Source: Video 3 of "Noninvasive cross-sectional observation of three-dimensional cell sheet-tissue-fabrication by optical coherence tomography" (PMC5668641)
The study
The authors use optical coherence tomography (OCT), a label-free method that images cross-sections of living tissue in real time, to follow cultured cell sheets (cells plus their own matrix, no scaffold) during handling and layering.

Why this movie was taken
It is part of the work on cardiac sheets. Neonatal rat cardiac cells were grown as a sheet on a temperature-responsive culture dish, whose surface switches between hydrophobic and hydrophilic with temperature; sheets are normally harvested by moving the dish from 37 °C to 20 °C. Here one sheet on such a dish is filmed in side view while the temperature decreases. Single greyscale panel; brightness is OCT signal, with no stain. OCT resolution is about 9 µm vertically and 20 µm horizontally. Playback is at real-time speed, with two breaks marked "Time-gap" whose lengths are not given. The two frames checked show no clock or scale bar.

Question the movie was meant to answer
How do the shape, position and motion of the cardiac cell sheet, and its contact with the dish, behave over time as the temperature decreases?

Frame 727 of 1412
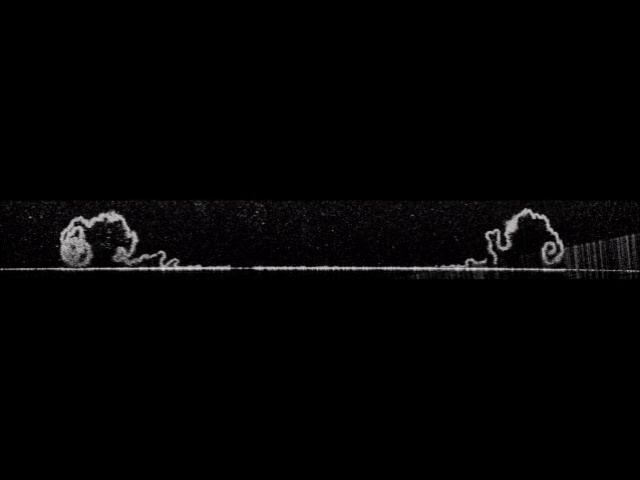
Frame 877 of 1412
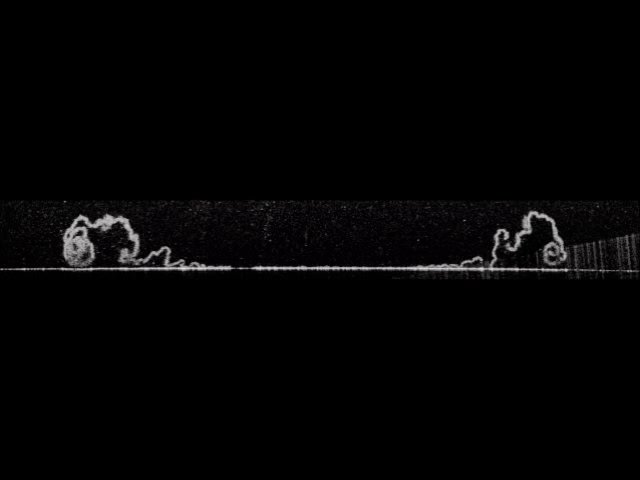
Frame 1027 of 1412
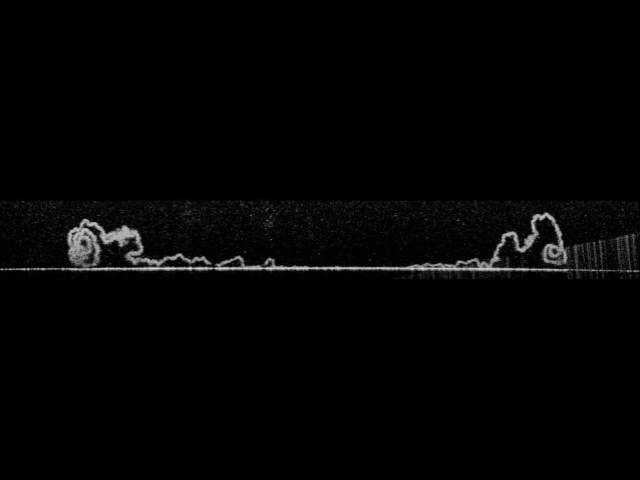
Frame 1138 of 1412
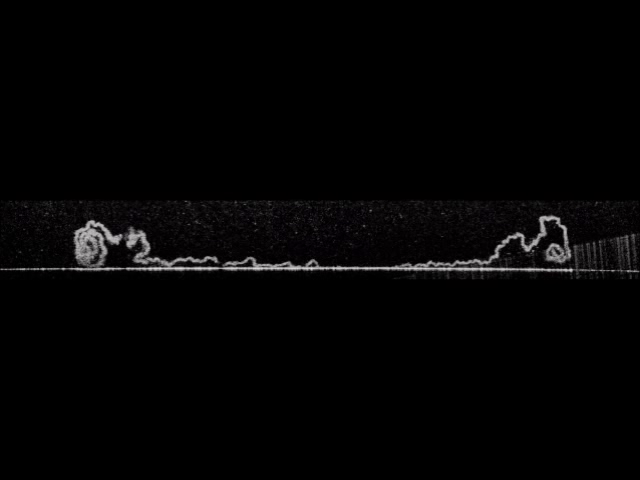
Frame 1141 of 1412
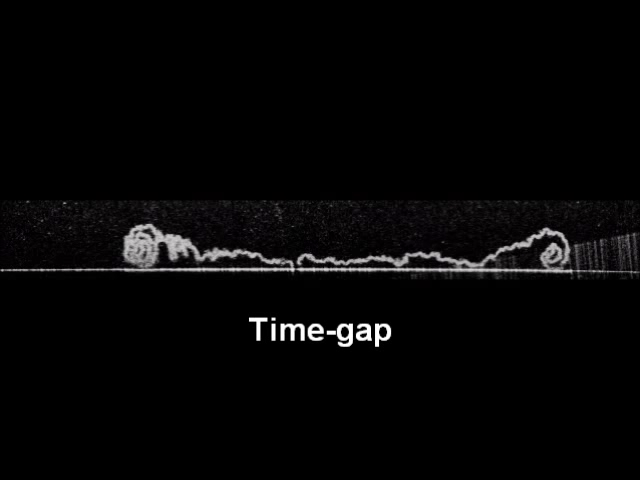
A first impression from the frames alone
Newly freed tissue buckles, and the sheet ends up slack and wavy instead of taut. Seen: ripples rise at each inner front, and after the second gap the layer between the coils is still wavy and pleated but hardly shortens further. Established: a thin layer buckles when compressed in its plane or when its length exceeds the available span, while simple tension flattens it. Inference: shortening along this slice is stored largely as folds. Possible sources of the excess length are contraction in the perpendicular direction, shrinkage of one face more than the other, slack fed in from the sinking arch, or swelling. This challenges the simple picture of a tensed sheet recoiling as it is freed.

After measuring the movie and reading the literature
Freed heart-cell sheet ripples, but mostly appears to shrink
As one sheet of rat heart cells peels off its dish, ripples rise at both peeling edges and the freed sheet stays wavy, but the ripples account for only a small part of the lost length, most of which looks like real shrinkage during a stretch that was not filmed.

A cell sheet stuck to its dish is held stretched, and cooling lets it go. The first reader saw ripples rise at both inner fronts and a wavy layer afterwards, and inferred that the lost length is stored largely as folds. What was seen is right; the inference mostly is not.

Ripples appear at 2 of 2 fronts of the one sheet filmed. On the left, five ridges had formed by frame 1099, and 4 of 4 that could be followed moved inward. Attached sheet traced the same way is flat to within 1%, so the ripples are real. After the second gap the layer stays wavy and the outer span changes by about 1%.

Whether ripples store the lost length depends on the margin and the vertical scale, which the movie does not give. On the left, the arch foot moved in 18 px; contour to a fixed attached point fell 6-9 px with square pixels but 15-17 px if height is stretched as in the paper's Fig. 4. A hole that closed meanwhile could restore constant length, but it closed late. On the right, the foot moved outward while ripples rose, so inward compression cannot explain those; slack from the arch or drift of the sheet is likelier. Both outer edges drifted rightward.

Across the second gap, outer span fell 10%, coil-to-coil contour fell 8-20%, and the layer brightened and thickened beyond the 8% change of bare dish. I infer real in-plane shrinkage as the larger part, about 0.6 likely. The large right-hand fold was pulled nearly straight, which argues against calling the whole sheet slack. Contour was already falling before the gap, so I do not claim that folding precedes shrinking. The left coil also grew, so some length may be wound up there.

Not testable here: tension, the perpendicular direction, the gap's length, and whether the slice stayed on the same tissue. Cause is untested. No other movie shows detachment; one of three opened shows a corrugated freed sheet after handling.

The source paper reports only detachment from both edges while beating. Contraction with thickening after thermal release is known in MSC sheets (PMC8046983), and edge peeling with contraction in fibroblast layers (PMC13274700). What is left is a live side view of a known process: a new case of a known kind, of modest interest.

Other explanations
A) Shortening along the slice stored largely as folds (first reader). For: left skirt with square pixels. Against: vanishes at the vertical stretch seen in Fig. 4; fails on the right; final excess only about 2-10%; contour fell across gap 2. 0.15.

b) Slack fed in from the arches. For: on the right the foot moves outward and skirt contour grows about 14 px, while the arch is redrawn and later straightened; left arch contour falls from about 100 to 92 px with square pixels. Against: left ripples arise at the front, away from the arch foot. 0.5 as the main source on the right, 0.2 on the left.

c) Rim or perpendicular contraction pushing the skirt inward. For: the left margin moves in. Against: the right one does not; no second view. 0.2.

d) Unequal shrinkage of the two faces. For: both margins coil. Against: ripples alternate in sign. 0.2, contributing.

e) Movement of tissue through the slice, or a different slice after a gap. It would mimic contour loss, hole closure and thickening. Not excluded; 0.25 for the gap-2 result.

f) Sideways drift of the whole sheet. For: left outer edge 59 to 74, right 561 to 570 before gap 2, both rightward. It explains part of the 'inward' motion on the left and the outward motion on the right. 0.4 as a contributor.

g) Swelling. 0.05. h) Tracing or display artefact as origin of the ripples: under 0.05 (attached control 1.003-1.008); their amplitude remains uncertain.

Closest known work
Nearest, PMC8046983 (opened): human MSC sheets released by cooling contract spontaneously, diameter down 2.4-fold, thickness up 8-fold. Same: contraction plus thickening on thermal release. Differs: endpoints only, other cell type, no live side view.

PMC13274700 (opened): fibroblast layers peel from the edges and contract along both in-plane directions. Differs: PDMS, fibroblasts, programmed curvature.

PMC6018151 (opened): actomyosin sheets contract from the boundary and buckle at the periphery. Differs: cell-free gel, folds perpendicular to the boundary, no peeling.

PMC5343287 (opened, passages only): OCT of human iPS cardiac sheets after transfer; detachment not filmed in the passages read.

PMC9187723 (search result only): buckling with a propagating furrow in Drosophila.

Left as new: only a live cross-section of ripples at the peeling fronts of one cardiac sheet.

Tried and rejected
Measurements against my reading: right foot moves outward while ripples rise; left contour falls 15-17 px of 18 px span at height x0.45; coil-to-coil contour fell about 6% (square pixels) before gap 2 while coil-top span rose 442 to 458 px, so shrinkage or coil take-up began earlier; the left coil grew across gap 2; one of four left ridges grew; the right fold straightened.

My first draft's claims that the skirt kept its length, that compression acted at the fronts in general, and that buckling preceded shrinkage are withdrawn or narrowed. The skirt measure in a check used a moving end point; a check uses fixed attached sheet.

Rejected methods: a single shortest-path trace ran along the dish line. Outlines at 937 and 1228, 703 totals, and several threshold-80 values including 739 and 1063 are spoiled by specks or a wrong foot. The first thickness measure was cut by the dish line, redone in a check. Pixel aspect could not be settled. Real-time playback is the authors' statement only.

